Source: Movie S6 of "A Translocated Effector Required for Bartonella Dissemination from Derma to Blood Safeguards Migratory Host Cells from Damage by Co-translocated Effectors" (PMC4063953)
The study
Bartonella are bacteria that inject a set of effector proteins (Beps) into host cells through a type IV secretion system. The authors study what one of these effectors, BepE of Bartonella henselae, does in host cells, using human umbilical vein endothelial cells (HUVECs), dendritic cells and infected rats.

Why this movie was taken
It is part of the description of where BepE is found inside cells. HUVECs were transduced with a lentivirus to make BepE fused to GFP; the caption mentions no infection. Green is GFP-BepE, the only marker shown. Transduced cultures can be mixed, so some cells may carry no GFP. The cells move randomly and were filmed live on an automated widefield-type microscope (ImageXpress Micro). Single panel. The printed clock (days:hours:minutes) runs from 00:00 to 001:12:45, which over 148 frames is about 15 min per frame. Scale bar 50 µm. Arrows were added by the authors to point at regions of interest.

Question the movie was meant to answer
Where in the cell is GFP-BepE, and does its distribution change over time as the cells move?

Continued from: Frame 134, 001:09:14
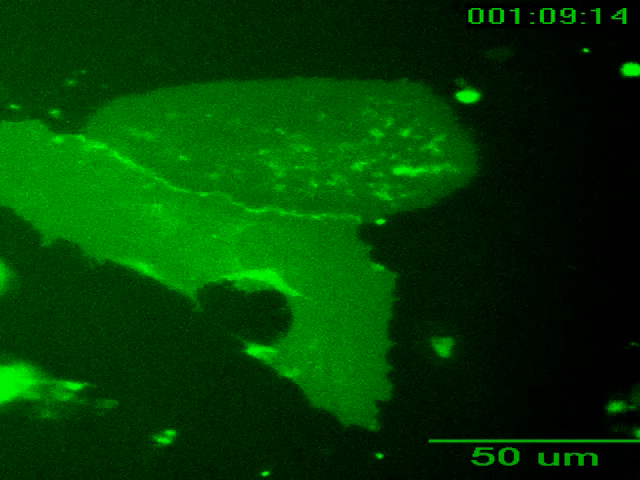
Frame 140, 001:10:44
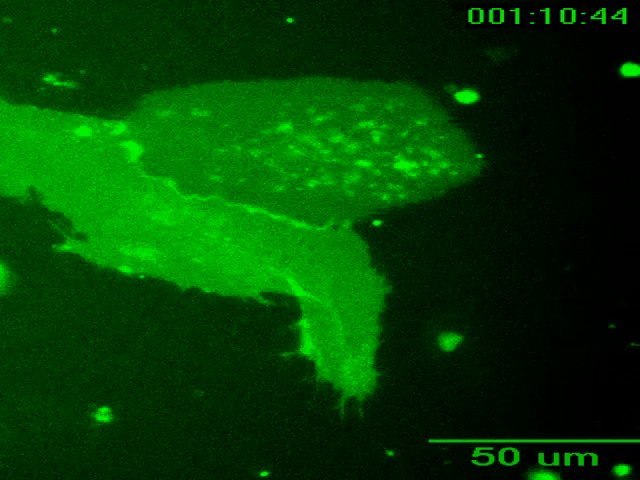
The lower endothelial cell repairs one side of its notch while withdrawing the other, and GFP-BepE follows that difference. The upper side fills with lamella by 09:29 and loses most of its wedge, consistent with membrane or cytoplasm unfolding. The lower side withdraws roughly 10 µm toward the arm, keeping a BepE-rich edge and retraction fibres. The arm narrows throughout, its tip shortens several micrometres without a bright cap, and a curved internal streak by 10:44 suggests folding. The earlier margin strip is left inside as new lamella passes it by 10:30, so it outlasts withdrawal.

The neighbour withdraws its tapered end about 10 µm, shortening the contact. The BepE line there becomes steep and patchy, then gives way to compact bodies between 10:30 and 10:44, probably gathered membrane as adhesions release; the remaining contact stays lined.

The neighbour's elongated bodies are lost among mostly rounder, more widely scattered puncta, favouring mobile, remodelling endosomes over fixed folds.

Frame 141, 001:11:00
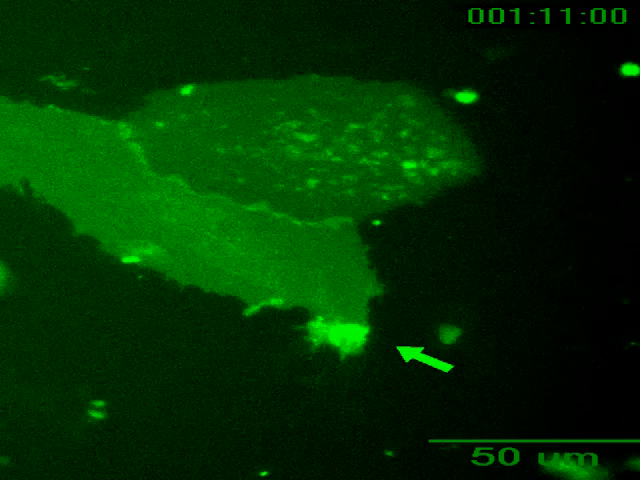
The lower endothelial cell releases the arm it had been narrowing, and GFP-BepE concentrates at once in the recoiled stump, as arrowed. The tip pulls in roughly 20 µm within 15 minutes, leaving faint retraction fibres, probably as its last adhesions fail under myosin tension. The uncapped tip, the flank wedge and the curved internal streak give way to one compact mass with a ragged fringe. This is too fast for new synthesis to be likely, so BepE already in the arm was probably gathered. Compacted cytoplasm must contribute, while folded or internalised membrane carrying BepE could add more; display scaling dims everything else.

The cell also loses its far notch corner, with only a small bright patch nearby, so withdrawal again enriches BepE unevenly. A short BepE-rich strand remains along the margin beside the stump, perhaps a fold or retraction fibre.

At the contact, most of the compact bodies disappear and a thin, beaded line remains, suggesting that gathered material redistributes while the junction holds.

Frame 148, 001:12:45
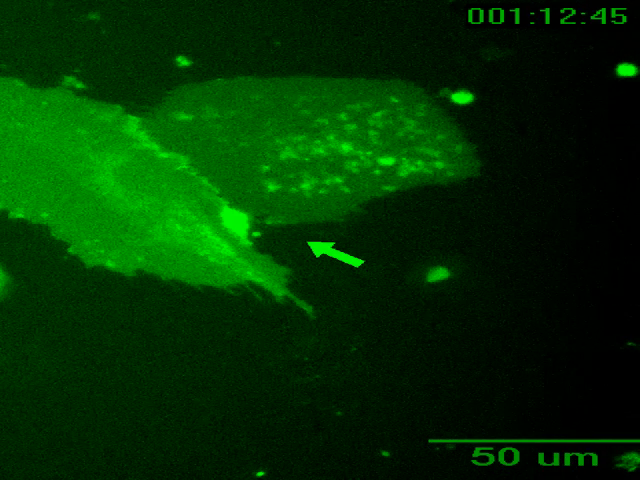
The lower endothelial cell now carries its rear forward, and the GFP-BepE mass rides on the withdrawing margin. The mass travels nearly 60 µm along its path: about 12 µm every 15 minutes until 11:45, then about 5 µm per 15 minutes as it reaches the corner of the contact by 12:00 and recedes along it. Movement lasting almost two hours favours sustained myosin-driven rear retraction over a single elastic recoil, with the contact perhaps resisting it later. Unlike earlier masses, it stays compact: this margin does not re-spread, so gathered membrane or cytoplasm would have no cue to unfold.

A thin tail remains anchored by 12:45 with retraction fibres but no bright cap, again showing enrichment where material collapses rather than where it stretches. A brighter streak runs from the tail into the cell, perhaps thickened cytoplasm, folds or carriers.

The neighbour stays put, its freed lower edge linked to the mass by a thin strand at 12:31. The remaining contact becomes serrated and BepE-rich, while the lower cell widens elsewhere without a continuous rim. In the neighbour, BepE puncta stay clustered.

Overall, BepE is dynamic: broadly spread, but recurrently concentrated at withdrawing rears, contacts and puncta.

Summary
Human umbilical vein endothelial cells crawl by spreading lamellae and releasing rear adhesions, probably through actin growth and myosin tension; neither was labelled. GFP-BepE begins broadly spread, with puncta and a grainy patch in one extension (00:00). From 01:30 it lines contacts between neighbours, breaking into beads and strands as gaps open. When the middle cell's rear recoils about 30 µm by 09:59, BepE gathers in a crumpled patch. Further releases repeat this, first in the follower (12:59-13:59), then in the middle cell (13:44-14:44), then in the lower cell (19:14, 001:02:45-001:03:30, 001:05:45, 001:11:00). Most masses loosen within minutes to hours, often as the margin re-spreads (16:44, 19:59, 001:04:45). The last stays compact while its margin withdraws nearly 60 µm, to 001:12:45. Spreading fronts gain only brief arcs, never a lasting rim. Cells repeatedly touch, part and touch again. In the fainter neighbour, countable puncta rise from a few at 001:03:30 to about forty by 001:12:45. BepE thus redistributes within existing cells, repeatedly and largely reversibly.

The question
The movie answers this partly. It clearly shows that GFP-BepE distribution changes as cells move: a broad pool persists, while local enrichment comes and goes at cell contacts (04:44, 09:59, 18:59), withdrawing rears (09:59, 13:59, 19:14, 001:03:30, 001:11:00, 001:12:45) and puncta (001:04:45, 001:12:45). Free advancing edges lack sustained enrichment. Withdrawal does not always enrich BepE, however, and some contacts also retract. The movie alone does not establish plasma membrane or vesicle localisation: widefield imaging adds up thickness, folds and overlap, and there is no membrane marker or GFP-only control. In other work, BepE delivered by bacteria does reach the plasma membrane of these cells [PMC11556746]. Without BepE-negative controls, the movie cannot show whether BepE alters migration; other work reports that BepE counteracts the failed rear detachment caused by BepC [PMC7842960].

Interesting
First, BepE masses form where rears collapse, not where they stretch into tapers, and usually disperse on re-spreading. Once a fold appeared inside the cell before its margin gave way (001:08:59). This could mean BepE rides on membrane that folds and unfolds, or merely in thickened cytoplasm. I am confident of the pattern, not the cause. Ratio imaging against soluble mCherry and a membrane marker, with myosin inhibition, would separate these.

Second, puncta multiply gradually in the fainter neighbour, from about 001:03:44 and faster after 001:07:00, and remain clustered at 001:12:45. They could be endosomes, lysosomes, autophagosomes or aggregates. The increase is clear, their identity unknown. Rab5, Rab7 and LAMP1 co-imaging, dextran uptake and photobleaching would help.

Third, new contacts gain BepE lines (11:29, 16:44), even against a faint partner. In the lines measured with a faint partner, the extra brightness stays within what two overlapping lamellae could give; only the thick band at 06:44 clearly exceeds it. BepE may be recruited to junctional membrane, as the beads at cell contacts in the study's confocal Movie S5 would fit, but here my confidence is low. VE-cadherin co-imaging by TIRF or confocal, mosaic cultures with GFP-negative partners, and BID-domain mutants would test this.

